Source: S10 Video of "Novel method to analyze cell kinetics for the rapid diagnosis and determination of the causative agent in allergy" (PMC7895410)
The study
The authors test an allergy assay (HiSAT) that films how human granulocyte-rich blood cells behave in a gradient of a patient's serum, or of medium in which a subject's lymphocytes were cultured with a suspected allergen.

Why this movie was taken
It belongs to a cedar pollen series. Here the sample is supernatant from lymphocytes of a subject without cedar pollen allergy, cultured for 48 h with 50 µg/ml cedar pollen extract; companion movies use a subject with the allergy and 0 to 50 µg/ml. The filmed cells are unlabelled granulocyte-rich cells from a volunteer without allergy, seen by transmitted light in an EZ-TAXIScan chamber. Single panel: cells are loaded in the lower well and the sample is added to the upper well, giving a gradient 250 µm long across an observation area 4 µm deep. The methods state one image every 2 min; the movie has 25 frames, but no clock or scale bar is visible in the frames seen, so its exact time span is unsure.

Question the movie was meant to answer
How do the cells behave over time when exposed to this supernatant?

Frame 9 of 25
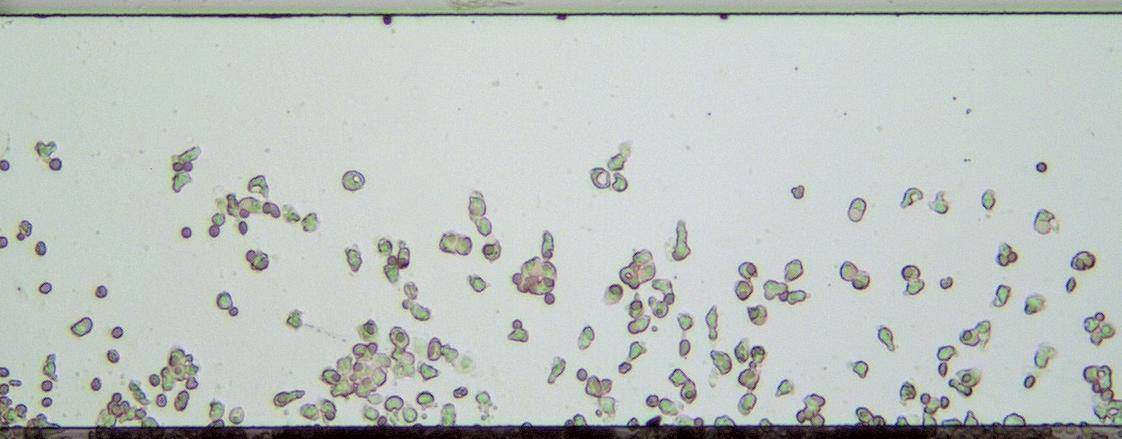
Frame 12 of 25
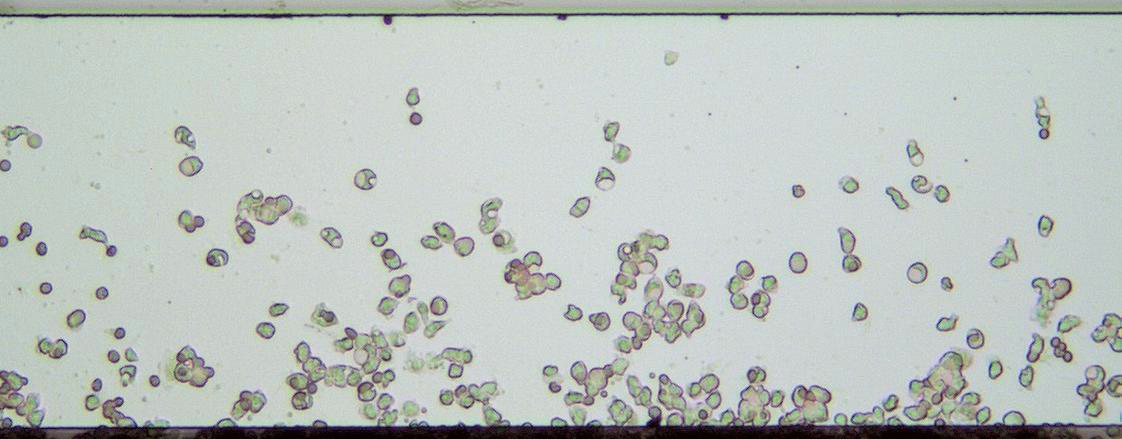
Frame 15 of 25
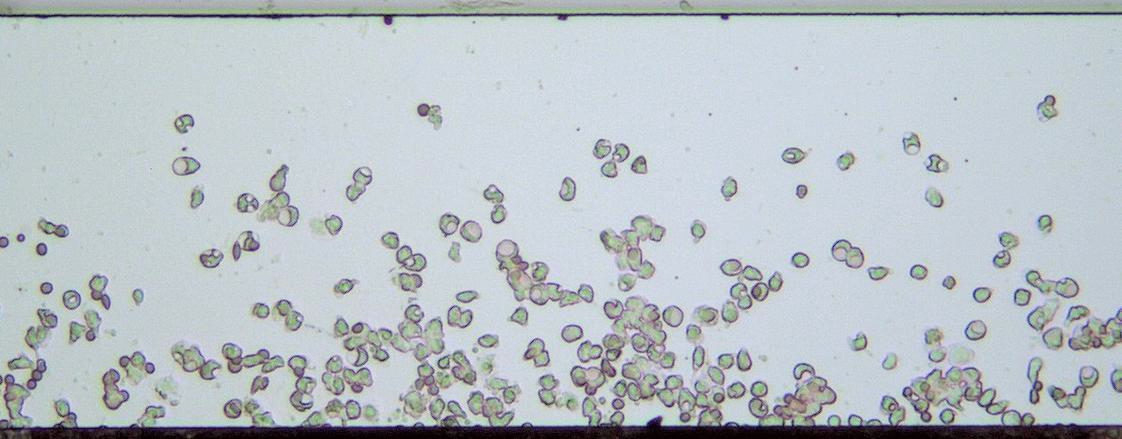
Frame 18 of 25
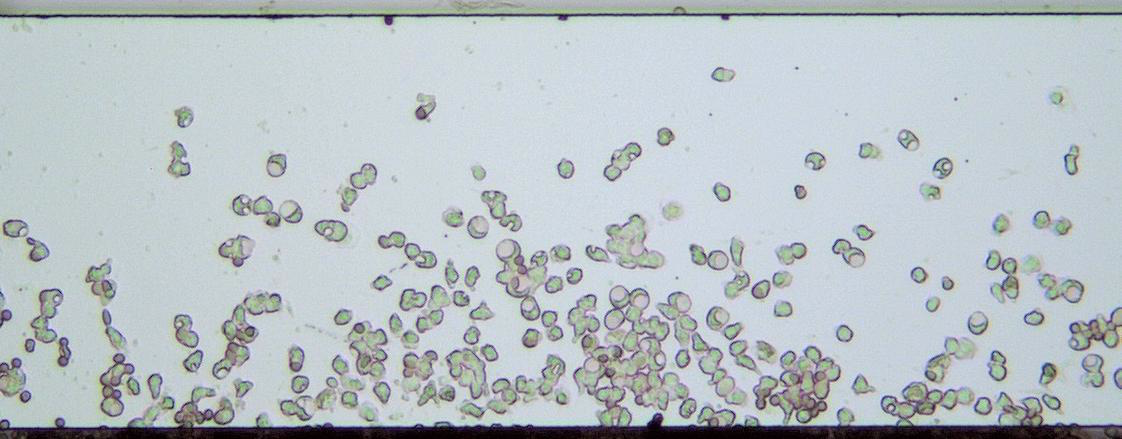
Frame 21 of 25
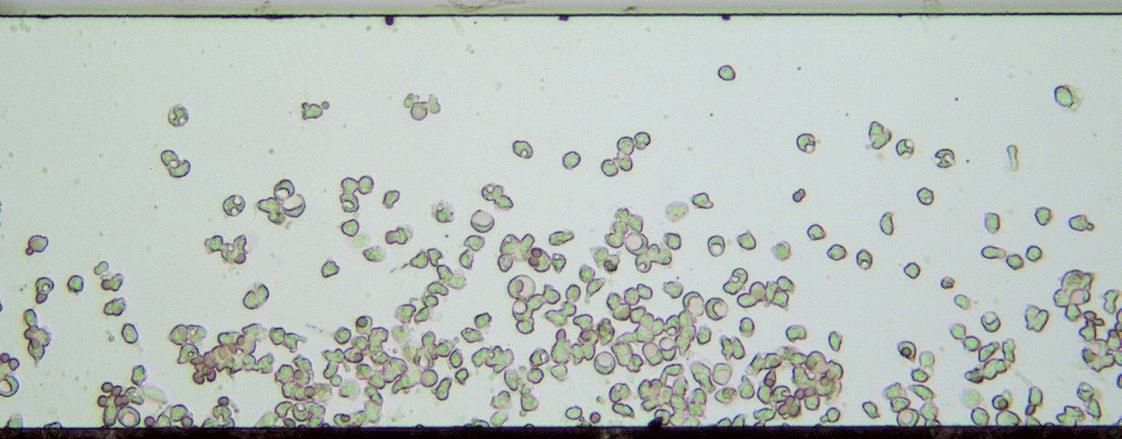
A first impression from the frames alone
Granulocytes become signet-ring cells around very large clear compartments. Seen: from frame 8 a leader is a crescent around a clear space, and later many cells carry one smooth round compartment, often about twice a red-cell width, with cytoplasm pushed into a rim. Many remain for several images. The notes favour vacuoles or blebs. Further alternatives are hyaline blebs from sublytic membrane attack or a swollen, decondensed nucleus before NET release. Sublytic complement and NET formation are known in neutrophils, but neither is shown here. Some affected cells still change shape, which argues against simple death.

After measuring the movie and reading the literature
Migrating white cells seem to swallow red cells
Large pale chambers appear in many white cells of this allergy-test movie, and in the three cases I followed they came after contact with red blood cells, so the white cells are probably swallowing red cells in a sample that also makes free red cells disappear.

Internalisation, pigment and cause cannot be tested in these files; what follows is seen unless marked as inference.

The granulocytes do become signet-shaped. From frames 7-8 leaders curl round a pale space, and by frames 14-25 many cells carry a smooth round chamber with cytoplasm in a crescent; about ten tan ones lie in one frame-18 crop. The two I measured are about 1.2 red-cell widths, not two, and did not measurably grow.

The chambers are of two kinds. Large ones are tan, keeping about 95% of red light, 90% of green and 83-90% of blue; a leader's is nearly clear. In 3 of 3 sequences chosen because they could be followed, red-cell contact came first: a dark disc replaced at the same spot by a tan chamber (A), two red cells against two granulocytes, then one, then a chamber (B), and attached red cells followed by a paling round cell (C). The inference is that granulocytes swallow red cells that then lose their contents inside.

Several findings go against it. Most chambers have no followed precursor. Free red cells are darkest in green but the chambers in blue. In one cell a dark disc stays in a large chamber over frames 16-22, and another chamber seems to vanish between frames 14 and 15. An automatic count gave at most 4 cell-associated tan discs in a frame, against 0-1 elsewhere. I therefore hold uptake at about 70% for the tan chambers and leave the clear ones open.

Free red cells also vanish. Of 35 positions in the upper third, 94% are occupied at frame 2, 14% at frame 4 and none at frame 7, before the front arrives. In 5 of 5 other movies 91-100% remain at frame 7, and none shows a signet population. Antibody with complement would explain both loss and uptake, but it is untested, and this is one chamber.

The text I read mentions no red cells, and Fig 4 plots only movement. Its panel for this condition is another chamber, where upper red cells survive and granulocytes look plain, yet migration is still poor. So the effect may be peculiar to this chamber or donor pairing, and does not explain away the paper's negative result.

Neutrophils containing red cells are known from smears in C3-positive haemolysis. Left as new is only the setting, probable uptake filmed during chemotaxis, and a caution for assays that mix donors without removing red cells.

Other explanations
1. Macropinosomes or fluid vacuoles: about 15% for tan chambers, about 40% for near-clear ones. For: leaders' chambers are almost background colour; transient chamber at frame 14. Against: tint and red-cell contact before A, B and C.
2. Hyaline blebs from sublytic complement: about 5% tan, 20% clear. For: red cells are lost in the same sample; some chambers lie at the edge. Against: tint, sharp inner boundary.
3. Swollen nucleus before NET release: about 2%. Against: several chambers in one cell and cells that stay motile.
4. Red cell over or under a granulocyte, without uptake: about 8% as the full account. For: such overlaps are seen in S6 and S9 and a dark disc persists in a chamber in frames 16-22. Against: crescent of cytoplasm and persistence.
5. Drift, focus or splice artefact: under 3%. Fixed specks stay in place and neighbouring cells are sharp.
6. For free red-cell loss only: osmotic or other non-immune haemolysis, or detachment and wash-out, together about 50-60%. S6 red cells turn pale yet remain. These do not by themselves explain uptake.

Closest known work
Nearest opened: PMC9713226 (opened), neutrophil erythrophagocytosis on a smear from a child with C3d-positive intravascular haemolysis. Same: red-cell destruction together with neutrophils containing red cells. Differs: a static smear from a patient. What is left as new is only the setting: probable uptake filmed during chemotaxis, with the dark disc replaced by a tan chamber.
PMC9834606 (passages opened): erythrophagocytosis in about 2% of neutrophils in Coombs C3-positive cold agglutinin disease; same differences.
PMC5586347 (abstract opening only): phagosomes with opsonised red cells, in macrophages.
PMC3335809 (abstract opening only): live imaging of IgG-coated red cells in RAW264 macrophages.
PMC3551912 (abstract opening only): serum heating alters human neutrophil chemotaxis and phagocytosis of zymosan.
One search for EZ-TAXIScan with red cells gave no such report.

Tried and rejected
Dark disc cores mixed red cells with granulocyte rims and were replaced by occupancy at frame-1 positions; there, late rises (top third 0.31 at frame 25) reflect granulocytes moving in.
Automatic tan-disc detector, total / cell-associated: S10 frames 12-18 gave 4/2, 7/3, 7/3, 10/4, then 4/0 at frame 20, 3/2 and 4/3; before frame 12 it gave 1-2/0. Other movies gave 0-5 total and 0-1 cell-associated in any frame, with S9 reaching 5/0 at frame 14. It misses many chambers seen by eye and is weak support.
Chamber growth: inconclusive and no longer claimed. The 4 px chord of A at frame 13 is a failed reading (dark disc).
One single-point reading, meant for a lower chamber at frame 16, gave 0.77, 0.83, 0.79 and probably hit cytoplasm or a rim; it was not used.
The nucleus/NET reading was rejected. Fig 4A was rejected as a record of the same chamber.

